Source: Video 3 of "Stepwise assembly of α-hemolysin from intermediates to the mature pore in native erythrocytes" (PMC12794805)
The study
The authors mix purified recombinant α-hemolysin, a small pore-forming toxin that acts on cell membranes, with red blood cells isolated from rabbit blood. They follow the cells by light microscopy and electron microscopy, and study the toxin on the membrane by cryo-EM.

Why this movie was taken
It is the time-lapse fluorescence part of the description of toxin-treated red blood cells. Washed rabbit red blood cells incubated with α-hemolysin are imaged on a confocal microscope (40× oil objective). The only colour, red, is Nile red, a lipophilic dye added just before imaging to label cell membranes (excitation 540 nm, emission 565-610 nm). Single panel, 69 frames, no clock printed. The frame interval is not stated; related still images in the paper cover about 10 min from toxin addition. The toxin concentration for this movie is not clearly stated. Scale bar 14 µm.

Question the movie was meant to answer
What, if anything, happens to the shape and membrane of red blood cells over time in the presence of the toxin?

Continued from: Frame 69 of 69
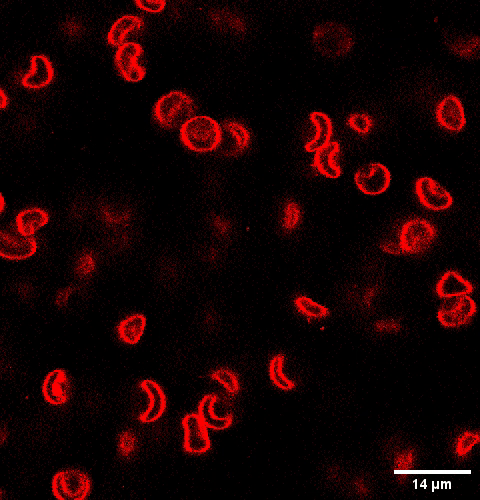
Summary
A red cell's shape reflects the balance between its volume, membrane area, bilayer curvature and spectrin skeleton. From other work, α-hemolysin pores let ions and water cross, upsetting this balance. Frame times are not given.

Up to about frame 13 nearly all intact cells are smooth, round rings with dark interiors, even while drifting, so they are probably swollen spheres. The touching pair's membranes are about 6 µm across, equivalent to spheres of roughly 110-125 fL, well above the usual 70 fL of a rabbit cell (PMC10891711). The upper cell then flattens from about frame 16 and is dented by 20; its partner flattens by 24 and is indented by about 31. The far-left cell flattens on one side from about frame 23 and shrinks steadily, with a shallower fold. The lower-left cell comes into focus at frame 35 already with a Nile red-rich patch, and is a crescent by 46.

The change is one continuous deflation. From frame 15 to 69 the section enclosed by each cell of the pair falls from about 30 and 26 to 15 µm², while the membrane contour stays near 20 and 19 µm. Knobs and strands on passing cells suggest limited blebbing or tethering.

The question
The movie answers the question partly. In the presence of toxin, round red cells become cups and flattened, folded shapes, losing volume inside a membrane envelope of nearly constant length. Among drifting cells, round outlines fall from roughly three quarters of those in focus (frames 1-15) to under a tenth (frames 53-69). The response is uneven, and blebs, vesicles and membrane loss are only suggested, because none was seen forming.

Cause is not established: there is no untreated control, so dye, solvent or a drift in medium tonicity could contribute, and most cells drift through, so population change partly reflects new arrivals and orientation. Nile red cannot show pores, ion flow or haemoglobin loss.

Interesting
1. Cells deflate and cup rather than visibly burst. The volume could leave by haemoglobin leakage and ghost formation or by calcium-activated potassium loss, as shown for E. coli hemolysin, an unrelated toxin (PMC3705273). In the paper's bright-field Video 6 a neighbouring round cell turns pale while staying round, so haemoglobin loss without collapse does occur. Confidence: high for deflation with conserved contour, low for cause. Test: track volume in 3D with haemoglobin absorbance and a calcium dye, with and without external calcium or a Gardos channel blocker, alongside toxin-free and pore-dead mutant controls.

2. Resident cells start within a few frames of each other but fold to different depths. Bound toxin, cell age or skeleton stiffness may differ, or the far-left cell may be seen from a less revealing angle. Confidence: moderate, from very few cells. Test: image labelled toxin on immobilised cells and relate its amount to the rate of volume loss.

3. The lower-left cell keeps a Nile red-rich knot that preceded its crescent shape, and a strongly stained drifting cell, followed from about frame 58 to 68, keeps internal spots as it tumbles. These could be crumpled folds, internalised vesicles or, for the drifting cell, a contaminating leukocyte. Confidence: low. Test: add an impermeant external dye and quencher, a nuclear stain and a spectrin label, then use serial-section electron microscopy.

